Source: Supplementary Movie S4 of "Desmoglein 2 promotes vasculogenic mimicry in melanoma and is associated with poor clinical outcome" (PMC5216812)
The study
The authors ask what the cadherin-family adhesion molecule desmoglein 2 (DSG2) does in human melanoma cells, and whether it matters for vasculogenic mimicry, in which tumour cells themselves form vessel-like structures. Their culture model is a Matrigel tube-formation assay, which tests whether seeded cells organise into tube-like structures.

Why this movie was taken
It is the DSG2-knockdown member of a control/knockdown pair in C32, a human melanoma line that normally expresses high DSG2. Cells were transfected with DSG2-targeting siRNA (which of several siRNAs is not stated) and seeded on Matrigel 48-72 h later; the partner movie uses control siRNA. Single panel, greyscale images with no fluorescent marker described, taken on a CV1000 confocal scanner box. Imaging began within 15 min of seeding, one frame about every 5 min; the printed clock runs from 0 to 6 h 04 min. The focal plane was shifted during the recording. No scale bar is given.

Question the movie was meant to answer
How do C32 cells with reduced DSG2 move, contact one another and arrange themselves on Matrigel over about 6 h?

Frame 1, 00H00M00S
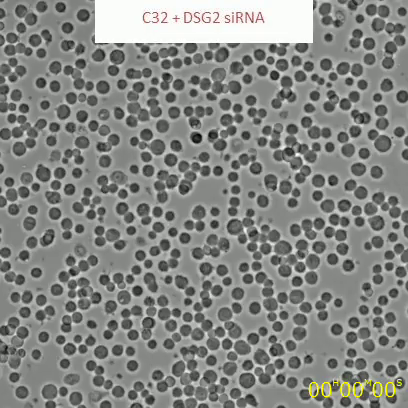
These are C32 melanoma cells just seeded on Matrigel, a laminin- and collagen IV-rich basement-membrane gel. In such assays, cells normally grip the gel through integrins, extend actin-driven protrusions, pull on matrix and neighbours, and align into cords enclosing cell-free spaces. Those cords need cells to reach one another and then hold on under tension. DSG2, a calcium-dependent cadherin best known from desmosomes, could supply part of that hold, or could signal to the motility machinery. Here siRNA has been given to lower it, so the experiment asks which steps still work: attachment, spreading, migration, lasting contact or network assembly. Knockdown is usually partial, and this unlabelled image cannot show how much DSG2 remains.

At time zero the cells are still in their detached, suspension-like state: nearly all are smooth spheres with no clear protrusions, as expected when cortical tension dominates before adhesions form. They vary widely in diameter, probably reflecting differences in cell-cycle stage or ploidy, and a few dark or granular ones may be dying. Many already touch in pairs, short rows and loose clumps, but at this density that probably reflects where they settled rather than adhesion. The gaps between them are likewise chance spacing, not yet network meshes.

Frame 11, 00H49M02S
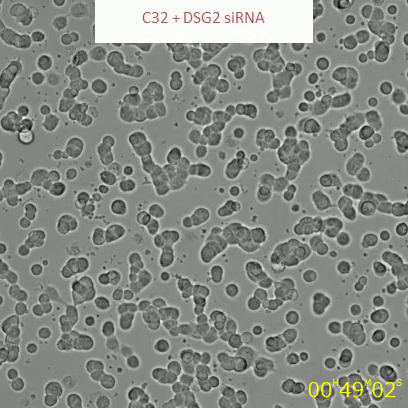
The knockdown cells are quickly turning chance neighbours into cohesive groups, so early contact and compaction still work despite the DSG2 siRNA. Separate spheres have gathered into pairs, short chains and lobed clumps whose members flatten against one another, widening the cell-free space between groups. Most gathering happens in the first 25 minutes or so; afterwards the groups mainly tighten and hold their places.

Flattened, lasting interfaces suggest real adhesion, with lowered cortical tension where membranes meet. N-cadherin is the likeliest source: in earlier work C32 cells had no E-cadherin and no other desmosomal proteins, and their N-cadherin was unchanged when DSG2 was depleted (PMC3928442). Neither molecule is visible here. Cells move only about a diameter or so, mostly without obvious protrusions, so fine processes, traction through the soft gel or passive settling could have brought them together.

Spreading lags: many single cells stay round, and only a few cells taper. The chains remain mostly separate, so this is local aggregation rather than a network. Control-siRNA C32 cells have also gathered into flattened clumps by this time, so this first step does not depend obviously on normal DSG2.

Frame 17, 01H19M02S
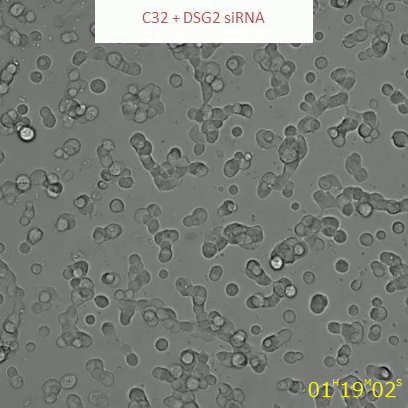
The knockdown cells are moving from compaction towards joining up: neighbouring groups now connect through tapered, stretched cells. In the upper centre, a cell narrows to span from one cluster to the group below it, and elsewhere another clump reaches its neighbour through a drawn-out stalk. At 49 minutes a fine process ran between a pair and a nearby group; now their bodies nearly touch. This supports the earlier idea that protrusions pull neighbours together, probably by actomyosin contraction against integrin grip, though force is not measured.

Within clumps, outlines smooth as cells press together; one three-lobed group becomes almost round. Contacts mostly persist under this reshaping, so whatever DSG2 remains, or other adhesion molecules, is enough to hold them so far.

Progress is slow and local. Many isolated cells remain round and barely move, and no closed mesh has formed. The newly bright cells probably sit higher on clumps and reflect the focal shift, so they are not evidence of death.

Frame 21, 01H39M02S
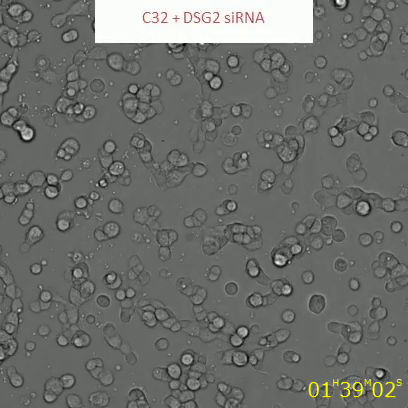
The knockdown cells mostly hold the contacts they have made, while a few stretch into links and network assembly stays slow. In the lower left, a row of four cells closes the one gap in its middle and becomes a nearly continuous string. The cells at either end hardly move, and the middle ones, which were already there, lie against the gel and elongate. That fits neighbours spreading and adhering until they meet, rather than one cell crawling to another. The cell spanning two groups in the upper centre now looks like a thin strand. It is probably being stretched between them, but the focal shift has also faded it, so neither breakage nor tension can be inferred.

The shift separates two levels within several groups: rounded cells with crisp edges appear to sit above fainter, flatter ones. This supports the earlier reading of the bright cells as higher-lying. The lower cells probably grip the matrix through integrins, while the upper ones are held mainly by neighbours and so stay round.

Many singles and small groups barely move, and no closed mesh appears. Adhesion is still adequate for clumping.

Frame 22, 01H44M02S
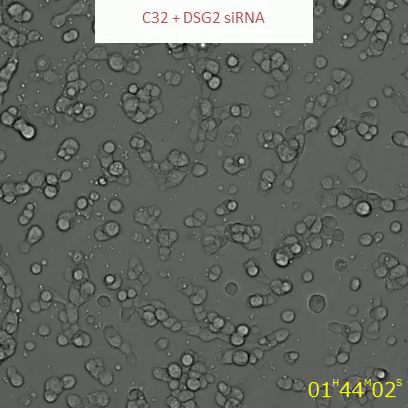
The knockdown cells barely rearrange over these five minutes. Groups, links and singles keep their places, with no new order, which shows that assembly is slow against a five-minute interval and that contacts already made are stable on this scale.

Right of centre, the faint tapered outline beside the pair is the out-of-focus body of a cell that has lain there since the first hour, touching the upper and lower cells; its apparent thinning comes with the focal drift and is not a tail being stretched. The short bridge from the pair to the cell below also persists. The strand between groups in the upper centre can still be followed, which argues against the break left open earlier, and the string of cells in the lower left stays joined.

Isolated cells stay round and nearly still, so the slow step is probably spreading and reaching neighbours more than holding on.

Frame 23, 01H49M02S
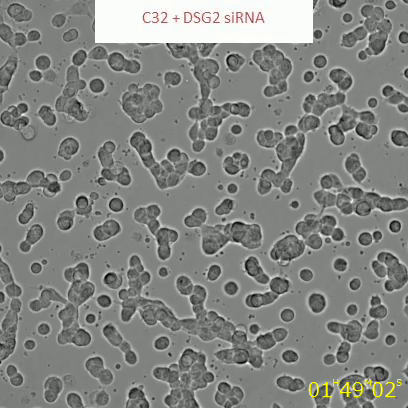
The knockdown cells have barely rearranged in these five minutes. Groups and singles keep their places, and the abrupt change in appearance is the focal plane being reset, back to a view much like that of the first hour, not a burst of spreading or assembly.

This view shows the cells to be better connected than they looked. The strand in the upper centre is a continuous column of cells with a narrow neck, so it had not broken. A long multicellular cord crosses the lower centre, and right of centre a fine process joins a chain to the clump below, though it may have been there already. A plump cell fills the space beside the pair. The bright upper cells are now faint rings, supporting the stacked arrangement.

Many singles remain round even here, so limited spreading looks real. Control-siRNA cells at the same time already include many flat, angular cells in broad groups, so the knockdown culture is probably lagging in spreading by now, although the two fields are focused differently. The cords here are still open-ended.

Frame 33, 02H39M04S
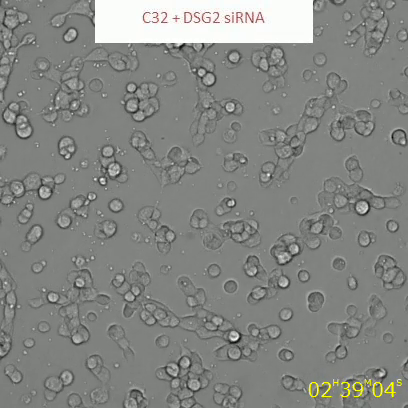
The knockdown cells are now turning clumps into drawn-out cords, slowly and mostly by changing shape in place. Right of centre, a lumpy row has aligned into a narrow cord with smoother edges. Below it, the chain and clump joined by a fine process have closed most of their gap. Both fit actomyosin tension carried across lasting contacts, though force is not measured.

Spreading is also advancing in part of the population. In the upper left, cells taper and extend thin sheets or processes towards neighbours, and near the lower right a compact pair becomes an elongated, pointed body. Integrin grip on the gel is probably strengthening there. The steady emergence of bright spheres and fading of lower cells mainly reflects a gradual focal change, so faintness alone does not show flattening.

Many singles stay round and in place, and the cords still enclose no clear mesh. Adhesion survives this remodelling; recruitment of distant cells remains limited, for reasons only the control could tie to DSG2.

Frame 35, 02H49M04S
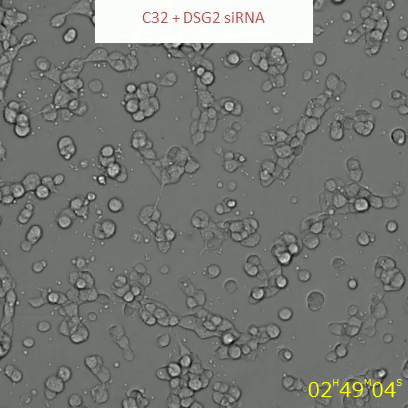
The knockdown cells are now bridging gaps with fine processes, so the reaching step that looked limiting is picking up. Left of centre, the pointed base of a spread cluster now connects to the group below through a thin, straight strand. Only a faint trace was visible ten minutes ago, so growth and sharper focus may both contribute. Its straightness suggests tension, but the two groups have not visibly drawn closer. In the lower centre, a clump sends a pointed cell upward whose thread now reaches, or almost reaches, the long cord.

Singles can take part too: beside the rosette-like cluster in the upper left, a cell that had been round becomes pear-shaped by 02:44 and extends its narrow end to the rosette. Near the lower right, the elongated cell extends a tip up to the clump above and meets a flattening neighbour below. Actin-driven protrusion followed by adhesion on contact probably explains these links.

Most isolated cells still stay round, and no mesh has closed. Control-siRNA cells at this time already form cords around several cell-free spaces, so assembly in the knockdown field is clearly behind.

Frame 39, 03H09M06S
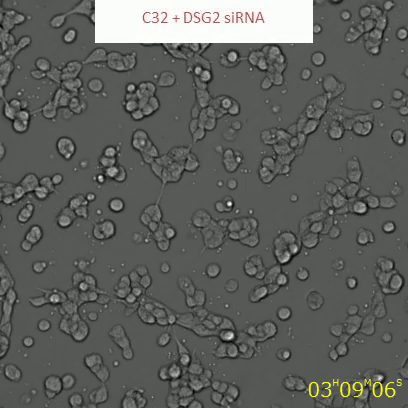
The knockdown cells are now joining groups into longer chains, through quick contact events set against slow overall movement. In the upper centre, the column's pointed lower tip stays short of the spread cluster until about 02:59. By 03:04 a thin link spans the gap, and the facing edge of the cluster has drawn into a matching point. Protrusions probably met, adhered and came under actomyosin tension, since both sides taper into the link while the cell bodies barely move.

The strand below that cluster has lasted these 20 minutes, and the cell at its lower end has become more pointed. Column, cluster and lower group therefore form one chain. In the lower centre, the clump's pointed cell stays joined to the long cord by its thread, and by about 03:04 a round single beside it hangs from the same part of the cord on its own short stalk. In the lower left, fine processes now appear to join a spread group to the cord.

Reduced DSG2 has not abolished linking or recruitment of singles, but most singles remain round and no mesh has closed, whereas the control cells already enclose several.

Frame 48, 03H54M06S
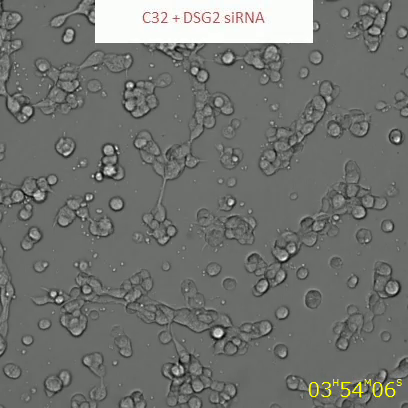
The knockdown cells are now consolidating their links: thin bridges become sturdier while clumps tighten. In the lower left, the fine processes between the spread group and the long cord have given way to a continuous band of elongated cells, supporting the tentative join in the last note. Cells have probably moved or spread along that contact as actomyosin tension aligned them. The lower-central clump also keeps its tapered link to that cord.

The strand below the central cluster has now lasted over an hour. It looks thicker and ends in a tapered cell, while the group it anchors has pulled in from an elongated shape to a compact knot, a change that began before the latest focal shift. The cluster also shows a pointed process towards an unattached group nearby, and at the top a tapered cell tethered to its clump extends a fine process towards the upper-central column.

At upper right, a cord shortens and thickens. The thin sheet between it and its neighbours is clear until 03:44 and only blurs with the focal shift, so contraction there has not visibly cost a contact. Many singles remain round and no mesh has closed. Durable links can form despite the DSG2 siRNA.

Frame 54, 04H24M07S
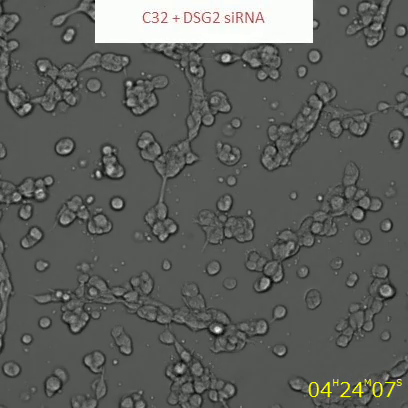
The knockdown cells are still extending their network at the edges while the older links hold. At the end of the long lower cord, a single cell that had stayed round sends out a fine tail from about 03:59 that reaches the cord tip by 04:04 and lasts to the end of this interval, with little movement of its body. An isolated cell is again being recruited, probably by actin-driven protrusion and adhesion on contact. At the top, the tapered cell draws closer to its clump while its fine leading process can be traced towards the upper-central column.

At upper right, the thin sheet between the cord and the adjacent group is in view again, and that group now sends a process to small cells beyond it. The sheet therefore survived the shortening of the cord.

The central cluster keeps its pointed flank facing the unattached group. The outer part of that process is harder to follow as focus drifts, so whether it has shortened cannot be judged. Most singles remain round and no mesh has clearly closed, so recruitment is possible despite DSG2 siRNA but sparse.

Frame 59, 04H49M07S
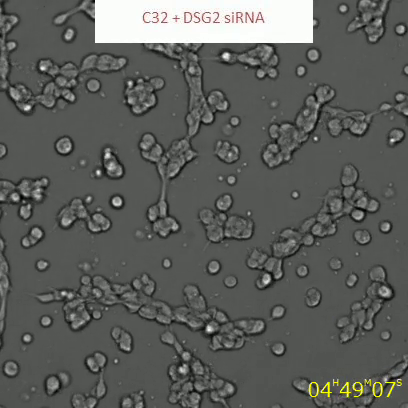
The knockdown cells mostly hold and broaden the links they have while many clumps tighten. The strand below the central cluster is now broader. Its upper end runs along the cluster's flank and its lower end merges into stretched cells, while the cluster narrows, so cell bodies are probably being drawn into the link under actomyosin tension. The tethered single at the end of the lower cord keeps its tail, and the clump beneath that cord keeps its link.

At the top, the tapered cell pulls in against its clump while its thin leading process still stretches towards the upper-central column, so this contact is being held rather than newly made. At upper right, the process from the small group to the cell beyond it persists too.

Elsewhere compaction dominates: the upper-right cord's lower end bunches into a thicker knob, and a small stack left of centre, with bright debris beside it, rounds into one smooth body, which could be compaction or a cell dying. Fine processes look fewer in several groups, but focus drift may hide them. Most singles stay round and no mesh has clearly closed.

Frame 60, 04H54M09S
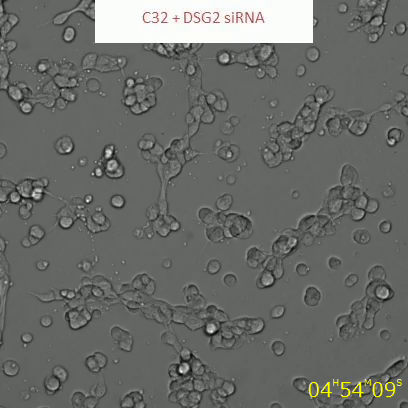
The knockdown cells have barely rearranged in these five minutes. Groups, cords and most singles keep their places, and the sudden field-wide change is the focal plane shifting again. The new view shows more fine connections than the last: the central cluster's pointed flank continues as a thin thread to, or almost to, the small unattached group beside it. At left, a straight process runs from one clump towards the next, and at upper left another drops from an elongated pair to the round cluster below. Some may be new, but so many appearing at once suggests that most were already there, probably lying near the gel surface.

Thin processes therefore outlast the moments when focus hides them, which means reaching has been more continuous than the last few frames suggested. Overlapping outlines within clumps again suggest stacked cells. Many singles still look round here, so limited spreading remains real, and no mesh has clearly closed.

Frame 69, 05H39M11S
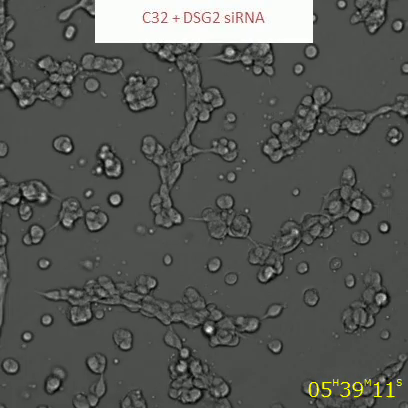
The knockdown cells are now converting fine contacts into cell-bearing bridges. The thread from the central cluster to the small group beside it spans the gap by 05:19 and thickens into a tapered arm. At upper right, the process beyond the small group fills out into a continuous bridge, and in the lower centre the hanging single and the clump's pointed cell merge into one stout link as the clump draws closer to the cord. Below the central cluster, stretched cells now fill the former thin strand, and the anchored knot lies closer. Cells have probably moved into these links under actomyosin tension while contacts held.

Reaching continues too. From about 05:24, the next central group sends one process almost to that knot and another that joins it to the right-hand cord. The single tethered to the lower cord stretches into a spindle with a thicker tail, strengthening its attachment.

Compaction proceeds alongside, as the spread clump at left rounds up and the lower-right chain bunches into a knot. Most singles remain round and no mesh has clearly closed. Links therefore mature despite DSG2 siRNA, but recruitment remains sparse.

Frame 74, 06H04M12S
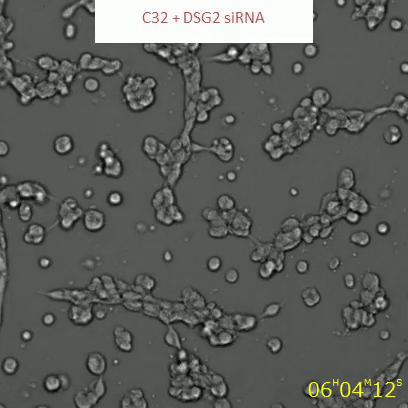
The knockdown cells end the recording with compaction more evident than new reaching. The process that the next central group had sent towards the anchored knot is last clear at about 05:44 and gone by 05:54, while the cell that bore it rounds up. The same group's thread to the right-hand cord stays visible throughout, so focus loss is unlikely to explain this. The probe probably failed to form a stable contact and was withdrawn.

Established links behave differently. Below the central cluster, the cells in the bridge bunch towards either end, leaving a narrow waist that still holds. The small group on the side arm rounds into a compact bulb but stays attached, and the bridges at upper right and between the lower clump and cord persist. Cortical and actomyosin tension probably drives the bunching.

At six hours the cells form cords, tethered clumps and many round singles, with no clear closed mesh; the largest connected group holds about a fifth of the cell-covered area. In the control movie almost all of it is one network around several open spaces, so this culture assembles far less, although one field each cannot prove that DSG2 loss is the cause.

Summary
C32 cells given DSG2 siRNA assemble by touching, compacting, reaching and then reinforcing selected links. At 0 h they are round and unspread. By 49 min chance neighbours have formed lobed clumps, showing that early cohesion still works. From about 1 h 19 min, tapered cells begin joining groups. Reaching becomes clearer from about 2 h 44 min: a round cell extends to a rosette-like cluster, a clump sends a thread to the long lower cord, and by 3 h 04 min a link joins the upper-central column to the spread cluster and a single hangs from the cord. By 4 h 04 min another single is tethered to the cord's end. Some threads become cell-bearing bridges by 5 h 39 min, while another is withdrawn by 5 h 54 min. At 6 h 04 min there are cords, tethered clumps and many round singles, without a clear closed mesh. Actin-driven protrusion, integrin grip, cell-cell adhesion and actomyosin contraction probably drive this sequence, though none was imaged. N-cadherin is a likely adhesive, since C32 cells keep it when DSG2 is depleted (PMC3928442). Focal shifts, notably at 1 h 49 min, 3 h 49 min and 4 h 54 min, make the timing of some thin links uncertain.

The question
The movie describes the knockdown cells' behaviour fairly clearly: they move little as individuals, aggregate early, mostly keep their contacts, and join groups through processes that often mature. They arrange themselves into open cords and compact clumps, leaving many cells isolated. Beside the control-siRNA movie, early clumping looks alike at 49 min, but by 2 h 49 min control cells are spread into cords around several spaces, and at 6 h almost all their area is one connected network, against about a fifth in the largest knockdown group. The visible difference is therefore in spreading and in joining clumps into a mesh, more than in first contact. This is one field each, with uneven seeding in the control and cell numbers not reliably countable. The amount of DSG2 remaining, replicate fields and a rescue are still needed to assign the difference to DSG2.

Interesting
Many singles stay round for six hours while grouped cells protrude, and the recruited singles lie close to a cord or cluster. Contact or local matrix tension may promote spreading, or these singles may be unhealthy. Earlier work found that DSG2-depleted C32 cells migrate more through filters and into scratches (PMC3928442), so the low mobility here may be specific to Matrigel or to the first hours. The pattern is fairly certain, the cause is not. Track singles with viability dye and DSG2 staining, on several matrices and seeding densities.

Thin links have different fates: the side-arm thread, the upper-right process and the clump-to-cord thread persist and thicken, another process retracts after stopping just short of its target, and the bridge below the central cluster narrows to a waist as cells bunch at its ends. Link survival may depend on making firm contact and on the balance of adhesion and contraction. Confidence is moderate. Image actin and N-cadherin, measure gel displacement, and cut links or inhibit myosin.

Several small groups, including one left of centre, round into smooth bodies between 4 h 49 min and 6 h 04 min. This suggests strong remaining cohesion and surface tension. Cell fusion, engulfment or death is less likely but not excluded. Confidence is moderate for compaction. Mix cells with two membrane labels, then perturb calcium or N-cadherin, alongside control siRNA.

